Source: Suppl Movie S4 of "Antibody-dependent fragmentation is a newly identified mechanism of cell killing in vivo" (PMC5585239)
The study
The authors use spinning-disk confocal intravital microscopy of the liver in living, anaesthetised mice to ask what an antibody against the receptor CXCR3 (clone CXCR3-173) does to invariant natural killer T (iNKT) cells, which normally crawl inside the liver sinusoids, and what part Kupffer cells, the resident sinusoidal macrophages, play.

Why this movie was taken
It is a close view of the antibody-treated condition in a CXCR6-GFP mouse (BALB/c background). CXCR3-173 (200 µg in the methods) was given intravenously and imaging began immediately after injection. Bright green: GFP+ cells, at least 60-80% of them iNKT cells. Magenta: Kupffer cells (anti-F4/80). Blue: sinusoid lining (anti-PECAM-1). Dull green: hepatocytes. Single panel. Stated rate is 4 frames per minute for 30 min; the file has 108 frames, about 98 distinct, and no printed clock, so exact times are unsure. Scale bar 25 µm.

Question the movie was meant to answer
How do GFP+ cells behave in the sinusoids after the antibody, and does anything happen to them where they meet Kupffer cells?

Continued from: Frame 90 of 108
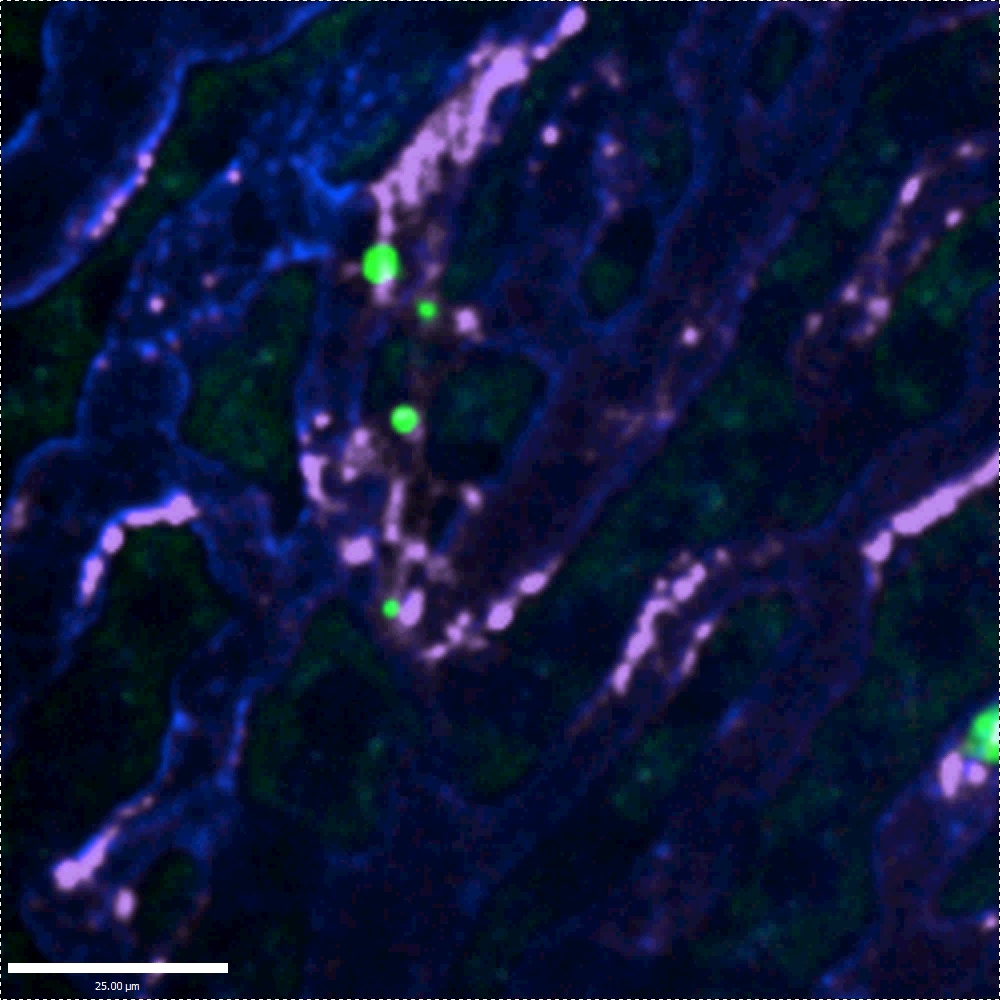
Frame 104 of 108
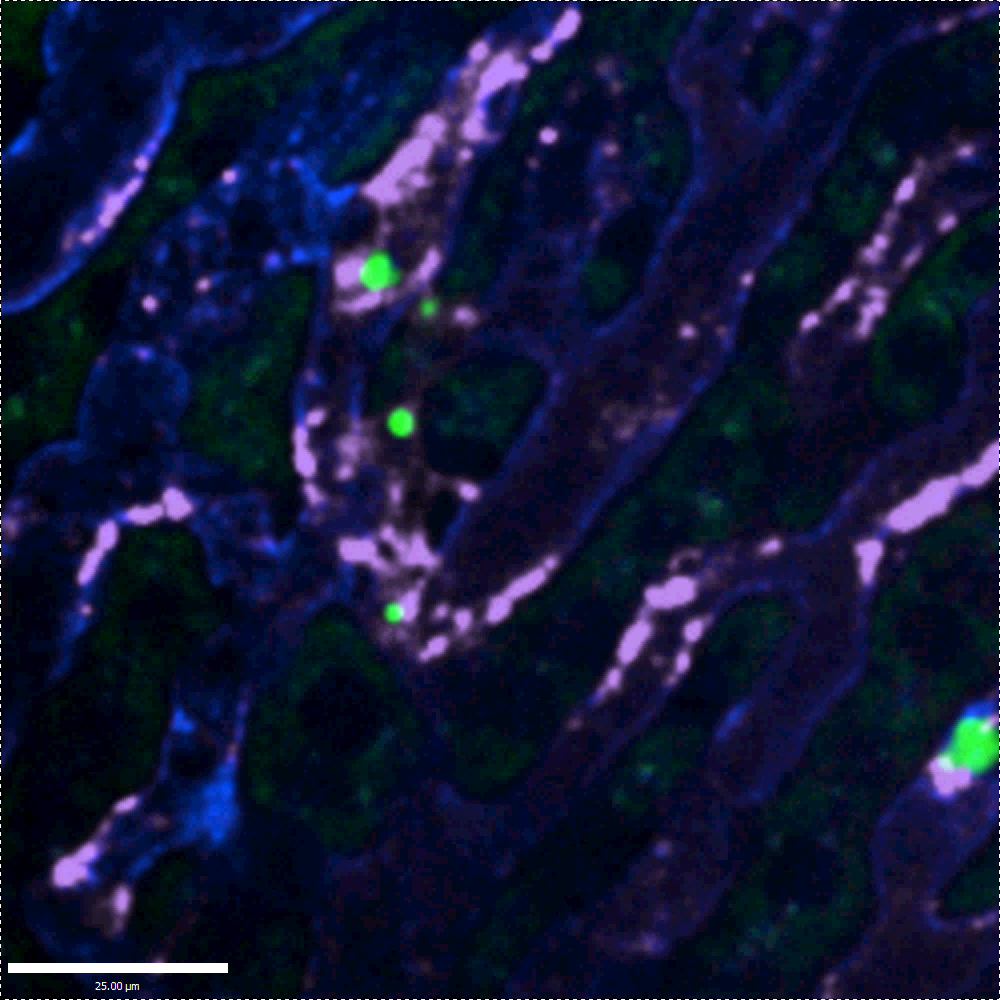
The upper Kupffer cell may be wrapping its torn piece more fully. F4/80, refreshed only about every 1.25 min, first thickens beneath the GFP+ sphere, then at the latest refresh shows a curved cup along one side and below it, with an edge rising on the other. This resembles actin-driven membrane advancing around a target. It suggests that the piece was not fully enclosed before, so my stable phagosome reading may have been premature. However, the complete cup rests on a single F4/80 image, and F4/80 and PECAM-1 patterns change elsewhere too, so a focus shift could have exposed an existing process. The sphere stays about 4 µm across and moves under 1 µm, with no clear digestion.

The GFP+ cell at the margin shifts only 1-2 µm over roughly 3.5 min at the stated rate, remaining rounded against F4/80. The donor crawled at about 10 µm/min, so this supports arrest at a Kupffer cell, possibly by Fc receptors, although the visible part shows no engulfment or stripping. The specks and lower spot persist, held in place.

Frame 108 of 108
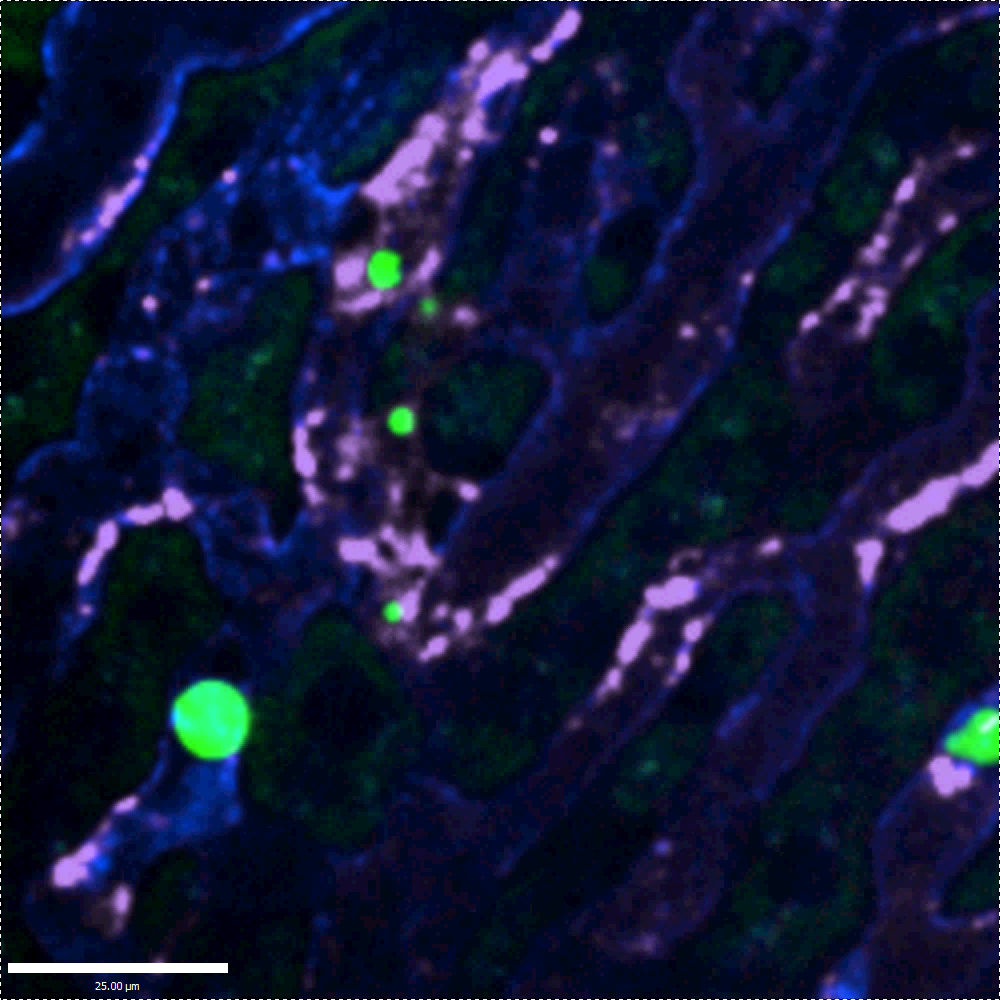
A new GFP+ lymphocyte moves through the sinusoids in a way unlike crawling: it is probably loosely attached and being pushed along by blood flow. Absent before, it appears beside an F4/80+ process, jumps about 15 µm, almost stops for one step, then jumps another 18 µm around the bend. At the stated rate each jump averages about 60-70 µm/min, several times the donor's speed, while the retained GFP+ bodies barely move. The cell starts slightly elongated and rounds to about 9 µm, without a visible front or tail. Other work describes liver-resident T cells as polarised crawlers and effector-memory T cells as rounded and moving freely in the vessels (PMC7527534), so this may be a different kind of CXCR6+ cell arriving from the blood; antibody-triggered loss of adhesion is also possible. It leaves no visible GFP on the F4/80+ process.

The cell at the margin stays against F4/80 but extends a blunt point, so it looks held yet still motile, not inert.

The upper Kupffer cell keeps its sphere, shifted under 1 µm. F4/80 is not refreshed in these frames, so whether its cup closes, stays or withdraws cannot be told, and the wrapping interpretation remains unconfirmed.

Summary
Lymphocytes crawl inside liver sinusoids by pushing out an actin-driven front and retracting a rear, and they meet Kupffer cells anchored in the same channels. At the stated rate, early crawling runs at about 7-16 µm/min. The central GFP+ cell loses material at least twice. First, by about 4 min (frame 16), its long process separates and leaves a speck along a faint F4/80+ strand between two Kupffer cells. Then, at about 6 min (frames 24-25), its stretched rear pinches off and a roughly 10 µm piece, about a quarter of its projected area, stays on the upper macrophage. By about 11 min the piece is a 4-5 µm sphere, and it persists to the end (about 27 min by frame count). The donor keeps crawling, turns back near 13 min, passes the same macrophage at 16-20 min without visible loss, and leaves. Other cells slide or squeeze past Kupffer cells without visible loss in this view. Late on, one cell stays at an F4/80+ patch and another, rounded, travels in rapid jumps. F4/80 refreshes only every fifth frame and PECAM-1 every eighth or ninth, tissue shifts around frames 80-84 spoil alignment, and about 2 min are probably missing before frame 84, so later times may be closer to 29 min at the end.

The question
GFP+ cells keep crawling after antibody, but contact with a Kupffer cell can end in loss of part of the lymphocyte, more than once for the same cell: frames 8-16 show the process separating, frames 20-27 show the rear stretching and tearing, and frames 46-108 show the pieces staying. A GFP spot on the lower macrophage, present from frame 1, may be an earlier piece, but its origin was not seen. The clearest case is one cell; in the paper's wider view of this recording (Movie S3), the lower crawling cell also has a small GFP+ body behind its tail at the start, which remains on an F4/80+ strand as the cell leaves. Frames 20, 46 and 79 show contacts without visible loss, and frames 84-108 suggest one arrest. No whole cell is seen engulfed, unlike B cells under anti-CD20, which Kupffer cells take up whole in the liver (PMC5048169). Internalisation remains unproven in a single optical plane; the late F4/80 cup rests on one F4/80 image. This movie alone cannot show that antibody or Fc receptors cause the tearing. The companion movies support it: under isotype antibody (Movie S5) a cell crawls over a Kupffer cell for several minutes and leaves no comparable piece, and the authors' legends report no fragmentation with isotype or with deglycosylated CXCR3-173 (Movie S8), whose Fc would bind Fc receptors poorly.

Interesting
1. The donor survives losing sizeable pieces and later passes the same macrophage intact (frames 66-79). Trogocytosis may remove antibody and CXCR3, letting the cell escape. The pieces come from the process and rear; on polarised antibody-coated B cells, antibody gathers at the uropod, where macrophages take it (PMC3022012). The behaviour is clear; the explanation is a guess from one cell. Labelled antibody, followed before and after stripping, would test it, as would Fc-receptor blockade.

2. The retained sphere keeps GFP for about 20 min. It is far larger than the submicron puncta described for cultured macrophages (PMC3022012), so it may be a resealed cell fragment rather than nibbled membrane. Acid normally dims many GFPs, so it may sit at the surface or in a slowly maturing phagosome. Persistence is fairly certain; location is not. Z-stacks with a pH sensor or lysosome dye would decide, with a membrane dye showing whether it contains cytosol.

3. The late rounded cell jumps at 60-70 µm/min, without the polarity of crawlers (frame 108). Antibody might weaken adhesion and release cells into flow, or it may be a new arrival from blood. Fast motion is moderately certain, the cause unknown. Flow tracers, wider fields and Fc-silent or isotype antibody would test this.

